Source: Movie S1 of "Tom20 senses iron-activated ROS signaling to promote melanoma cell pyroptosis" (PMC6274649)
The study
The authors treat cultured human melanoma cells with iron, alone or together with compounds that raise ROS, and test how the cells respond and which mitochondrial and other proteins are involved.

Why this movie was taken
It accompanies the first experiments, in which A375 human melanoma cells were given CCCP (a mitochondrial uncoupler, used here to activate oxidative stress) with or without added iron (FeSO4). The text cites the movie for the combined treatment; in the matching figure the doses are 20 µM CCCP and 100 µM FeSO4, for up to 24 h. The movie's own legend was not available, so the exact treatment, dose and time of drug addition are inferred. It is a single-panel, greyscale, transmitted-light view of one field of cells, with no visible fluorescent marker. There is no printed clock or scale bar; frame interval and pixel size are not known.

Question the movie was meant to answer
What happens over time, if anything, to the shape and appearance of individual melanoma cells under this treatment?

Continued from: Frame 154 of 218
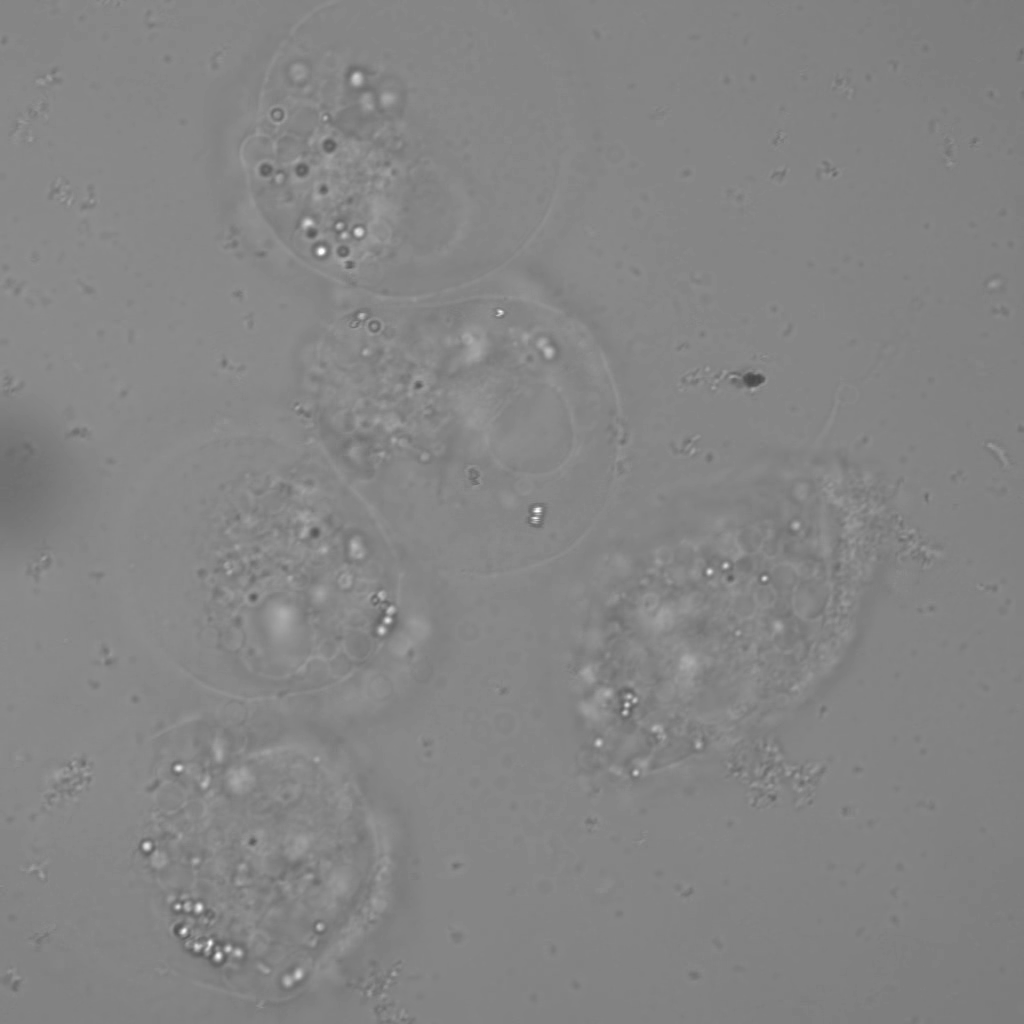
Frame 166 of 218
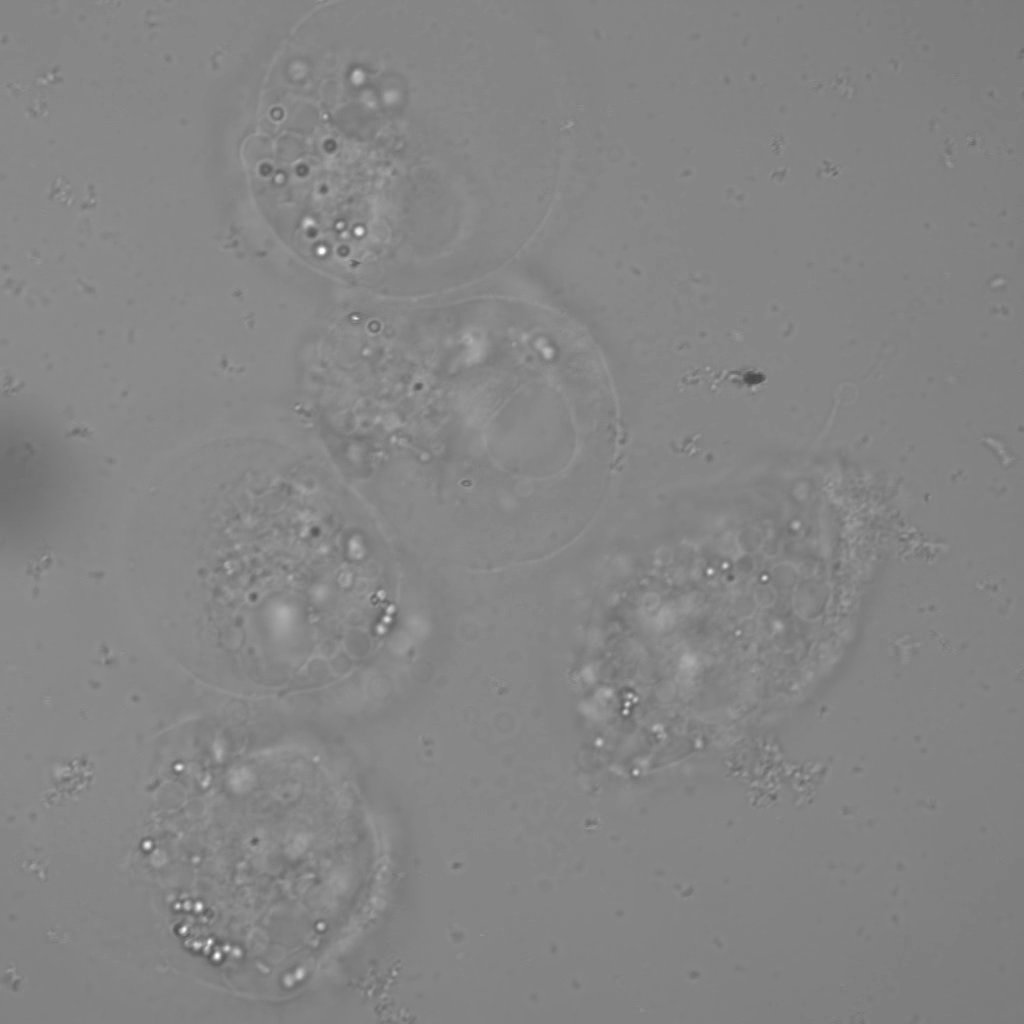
The cells remain as static, low-contrast remains, with little sign of active work or further collapse. Granule clusters in all five hold their places, and rounded nuclear outlines persist in the top and second cells. If their membranes are leaky, as the earlier abrupt failures suggest, little osmotic gradient should remain to drive more swelling.

In the second cell, the bright particles reach the rim early, then fade from view, while a darker one jiggles near the nucleus without travelling far. This suggests Brownian motion, with the first drifting out of focus and the second loosely confined. The cell's lower margin retreats only slightly and stays smooth, so the membrane still forms an enclosing outline even if solutes can cross it. The nuclear rim moves outward only a little more, so nuclear swelling is slowing. Because debris also appears outside the spindle cell, I was too confident in reading all the mobile particles as freed organelles in dilute cytosol. The spindle cell itself remains slack, without fragmenting.

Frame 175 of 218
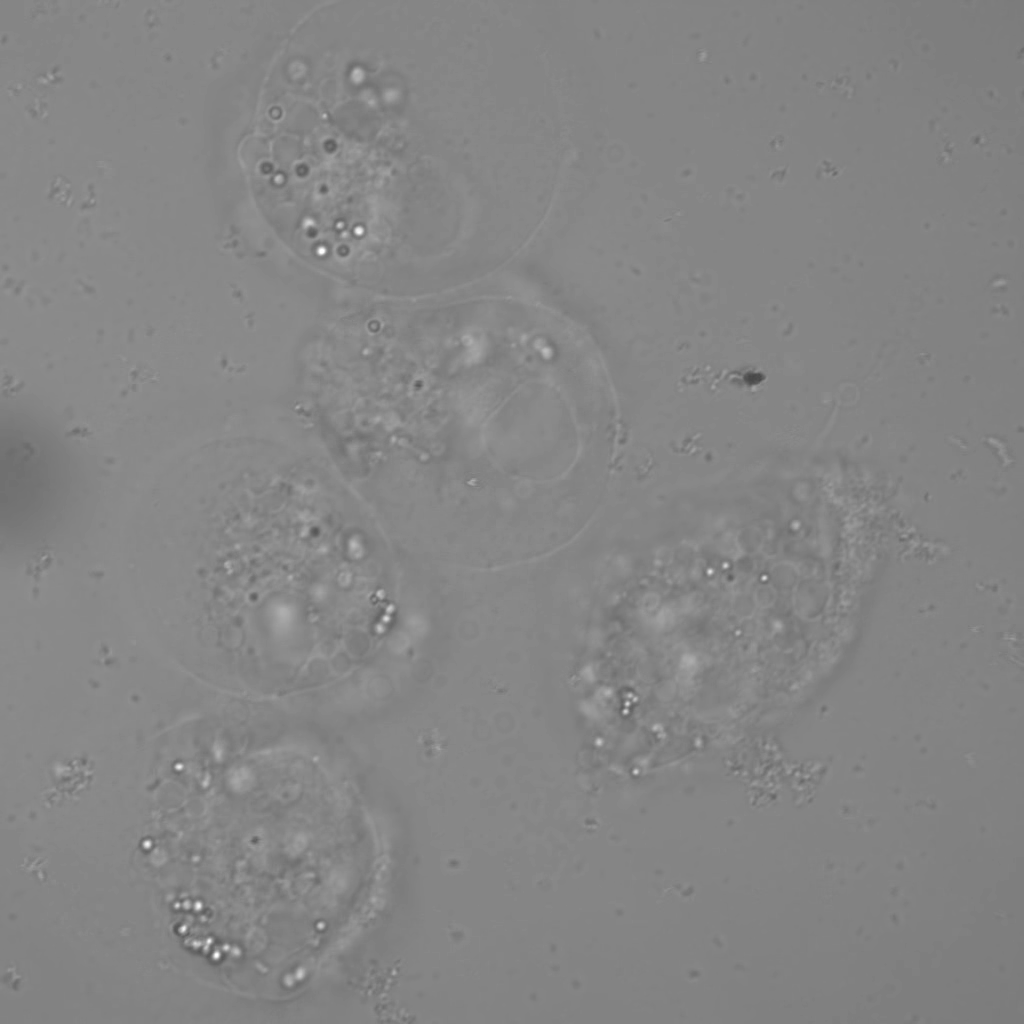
The cells remain swollen but static, with no visible sign of recovery or of further collapse. The granule clusters in all five keep almost the same arrangement, and the top, second and third cells keep faint, smooth, rounded outlines around clear compartments that now look much like the medium. Active transport has therefore probably stopped, and the outlines are probably membranes that no longer hold back the cytosol, although this view cannot test whether ions or proteins cross them.

The only clear motion is passive-looking. The second cell's small particle below the nucleus keeps jiggling and changing appearance within a short range, and a granule near its upper margin comes and goes, consistent with Brownian motion through the focal plane. Loose particles outside the cells also appear and vanish, so some of these could be floating debris.

The second cell's nucleus keeps a rounded outline, at most slightly wider, and the slack spindle cell does not fragment. This persistent swelling still fits oncotic, lytic-type injury better than apoptosis, but does not establish the moment of death.

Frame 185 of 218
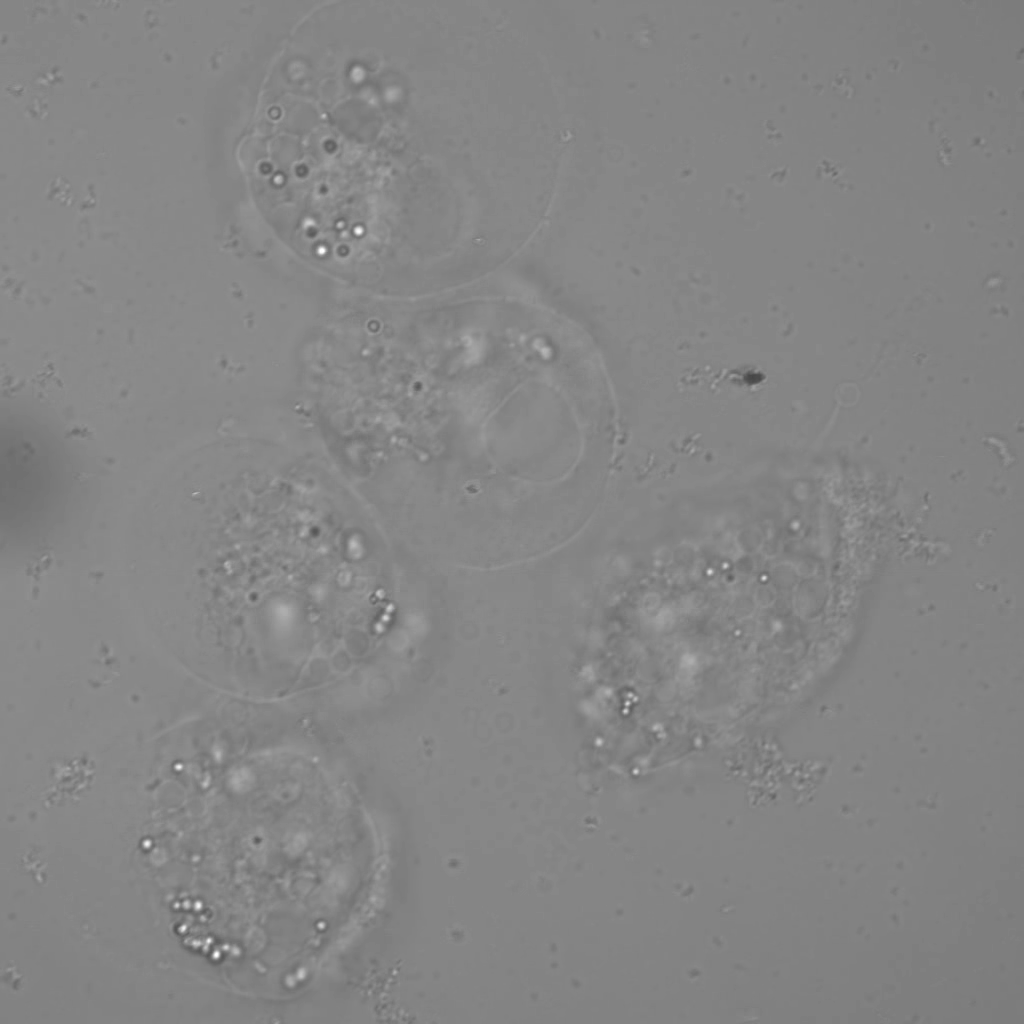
The cells stay swollen and static. Outlines and granule clusters barely move in any of the five, so there is still no evidence of recovery, renewed cytoskeletal work or apoptotic fragmentation.

The subtle change is inside: thin-walled, clear vesicles become easier to trace, beside the granules in the top cell and along the lower margin of the third, where neighbouring walls meet. These are probably dilated endolysosomes, ER or mitochondria pressed together, and continued water entry into organelles could make them stand out. A slight focus drift could too, because the top cell's nuclear outline fades while the second cell's gets crisper. The second cell's nuclear rim moves out only marginally here, continuing the earlier slow expansion.

The small particle below that nucleus still jiggles without escaping, and other specks come and go near the top and third cells' rims, as expected of passive Brownian motion. The slack spindle cell is unchanged, so its leak has not led to further visible disintegration.

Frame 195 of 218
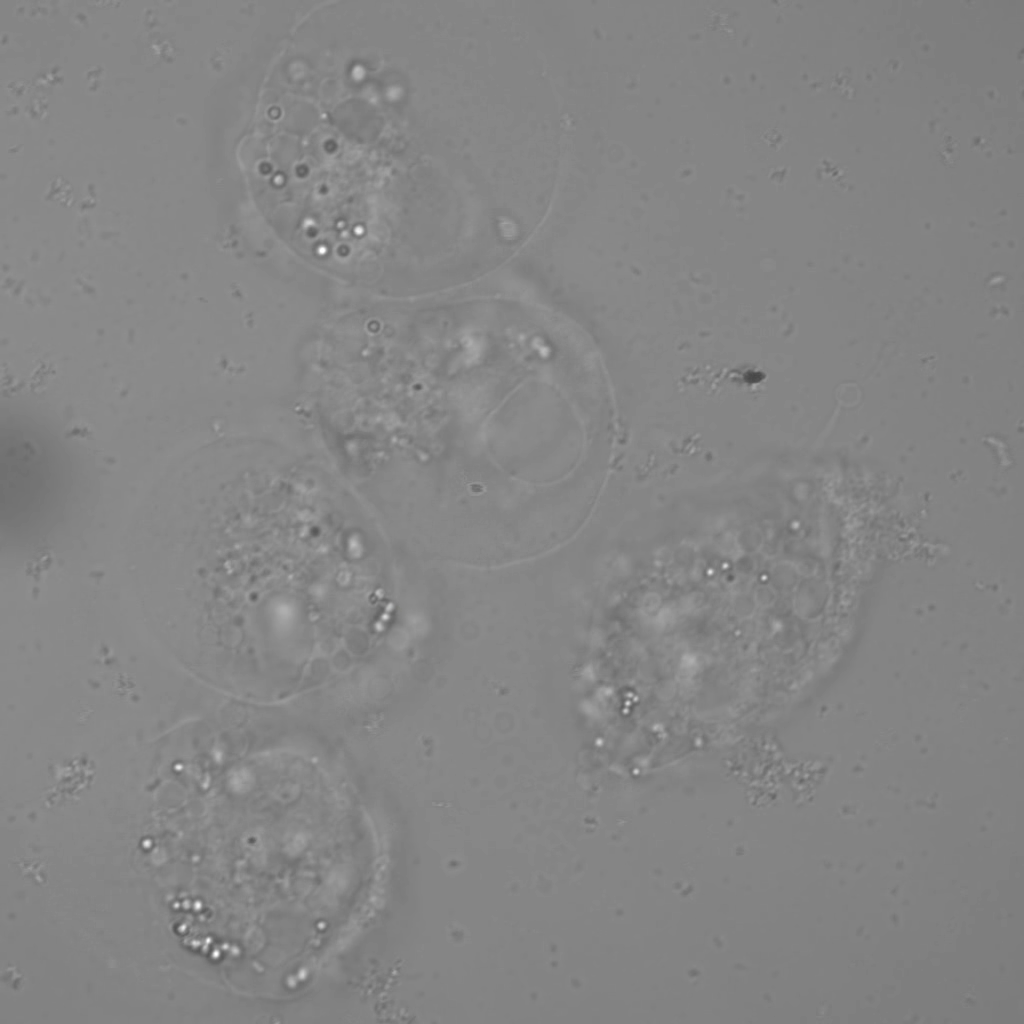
The cells remain swollen and static. Outlines, granule clusters and clear vesicles are almost unchanged in all five, so little osmotic drive for further swelling seems to remain and active transport is undetectable. The second cell's nucleus keeps a continuous rim and widens so little that its swelling is probably near its limit, and the vesicles in the top and third cells grow no further.

Only small particles move. The one below the second cell's nucleus still tumbles within a short range after many frames, which suggests a weak tether or residual cytoskeletal mesh rather than entirely free fluid. By contrast, specks appear for single frames at scattered sites in the top cell's clear zone, and a larger pale body appears near its rim only at the end. That body could be a drifting organelle or debris outside the membrane; as the rim stays smooth, it is not evidence of a new bleb or rupture. The slack spindle cell remains intact in outline, without apoptotic fragmentation.

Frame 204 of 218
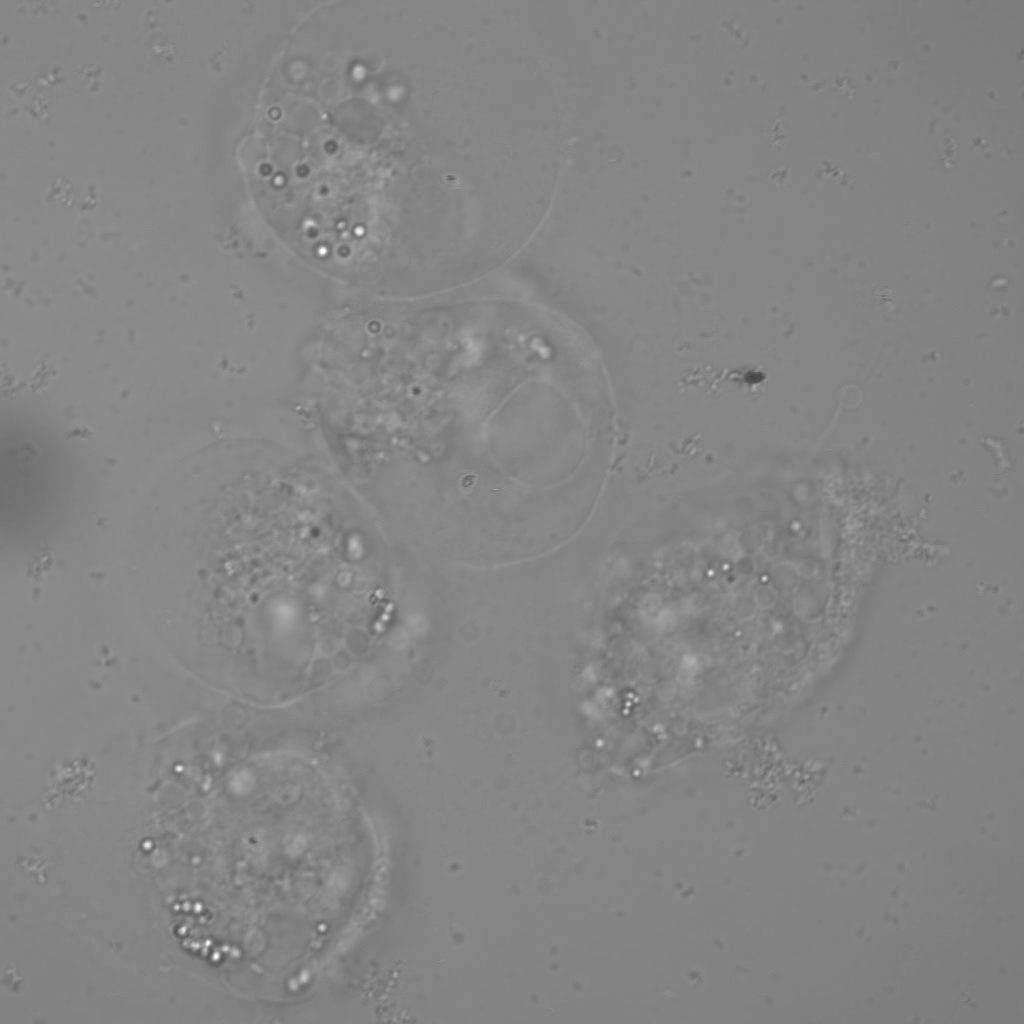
The cells hold their swollen plateau: outlines, granule clusters and clear vesicles stay almost fixed in all five, with no sign of recovery, renewed transport or further collapse. The second cell's nucleus keeps its rounded outline, any widening too slight to count as swelling.

The informative motion is in the top cell. The pale body near its rim stays in view for several frames, shifting back and forth and switching between pale, dark and bright as it tumbles through focus, then is lost late in the interval. It never crosses the smooth rim, so a loose organelle enclosed in dilute, poorly structured fluid now seems likelier than debris outside, though debris lying above or below the cell remains possible. The second cell's particle stays within its short range below the nucleus, so that spot probably keeps a tether or some residual mesh. This contrast suggests uneven loss of cytoskeletal structure. The spindle cell remains slack and unfragmented.

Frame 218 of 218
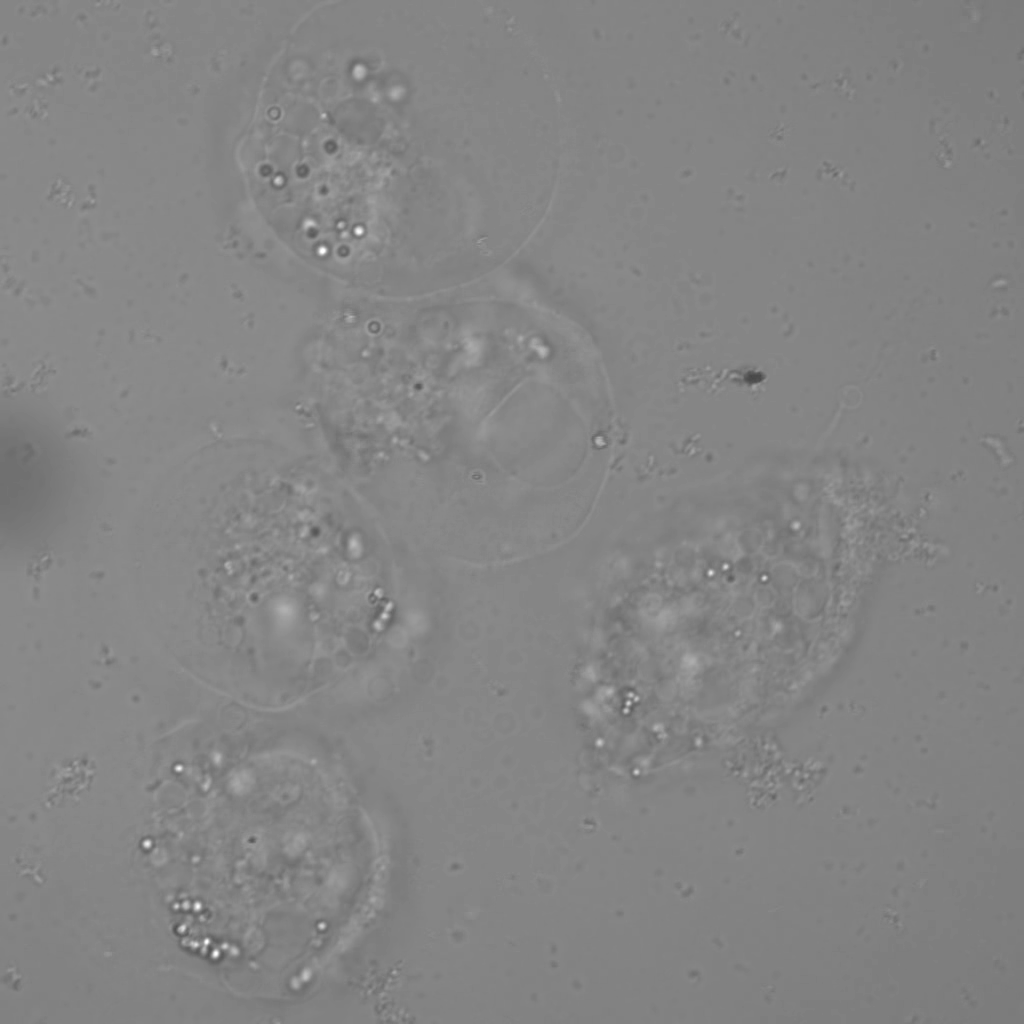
The cells end the movie as swollen, static remains, with outlines and granule clusters almost fixed in all five and no sign of recovery or collapse. The second cell gives the clearest last evidence about its interior. One particle stays in its short range below the nucleus, while a brighter one appears nearby, then lower down, then beside the rim next to the nucleus, without being seen outside. If both lie inside, a local tether or patch of mesh holds one while the other drifts through dilute fluid; debris above or below the cell remains possible. The top cell's free margin stays in place as a faint line.

Overall, spread cells rounded and ballooned, then each gave way abruptly at its own time and lost contrast with the medium, leaving persistent nuclei and no apoptotic fragmentation. This favours lytic-type injury with probable membrane failure. In other cells, gasdermin pores or pump failure from ATP loss produce similar swelling. This movie cannot separate them, measure permeability or fix the moment of death, and it includes no untreated or single-drug comparison.

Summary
These A375 cells probably lost control of their volume, swelled, and then lost their membrane seals one by one. Normally, ion pumps fuelled by ATP limit water entry, while a membrane-anchored actin cortex holds cell shape. At frames 1–30 the cells were spread and remodelling ruffles, spikes and lobes. From about frames 40–59, smooth granule-free rims appeared in all five, as expected if membrane lifted off the cortex over incoming fluid. Granule movement slowed over the same period, and by about frame 75 granules in the chain mostly held their places. By frames 88–108 the four chain cells held large rounded clear compartments, while the spindle cell became oval, then slack. Each cell then changed abruptly within about one frame: the spindle cell at 101, the second at 115, the top at 128, the third at 129 and the bottom at 137. Around or soon after these jumps, the dark borders and bright rims faded toward the contrast of the medium, and granule drift stopped. The kymograph's steps near frames 115 and 129 are part of this. They are not a field-wide focus change, because the spindle cell and substrate debris stayed the same, and adjacent cells shifted as pressure on them probably changed. From about frame 140 to 218 the cells barely moved, without recovery or apoptotic fragmentation.

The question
Partly. The shape change is clear: spread cells (frame 1) develop smooth clear margins (frame 59), round up and balloon (frame 108), then give way abruptly and persist as faint, static remains (frames 166 and 218). Nuclei remain traceable in some cells, and no cell breaks into apoptotic bodies. This favours a lytic-type injury with probable membrane failure. Pyroptosis is one possibility: in B cells, the same doses of CCCP and FeSO4 caused swelling and release of a cytosolic enzyme through a gasdermin E pathway [PMC10362643]. Other necrosis is possible too, since swelling alone can activate the membrane-rupturing protein NINJ1 [PMC10657445]. The movie cannot separate these, measure permeability, or time death. With no control, single-drug comparison or known time of addition, it cannot show that iron and CCCP together are required.

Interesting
1. The four chain cells balloon mainly to one side, while granules stay packed opposite (frame 108). Local cortex weakness may decide where membrane lifts; moderately sure of the asymmetry, unsure of the cause. Test by imaging F-actin, a membrane marker and a leakage dye together in three dimensions.

2. Failure is sudden in each cell but staggered, and the spindle cell, which never makes a large balloon, goes first (frames 101–137). Its shape, adhesion or lack of neighbours may lower the volume it can tolerate. Confident of the timing, less of membrane rupture as the cause, and it is one spindle cell. Test with a leakage dye and micropatterned cells.

3. The second cell's nuclear rim moves outward after its probable leak, fastest before about frame 155 and then slowing, while the cell margin draws in; the top cell's does so more weakly. Nuclei may swell once the cytosol exchanges with the medium. Confidence is moderate, because only part of each rim is visible and slow focus drift could contribute. Test with a nuclear-envelope marker and volumetric imaging.

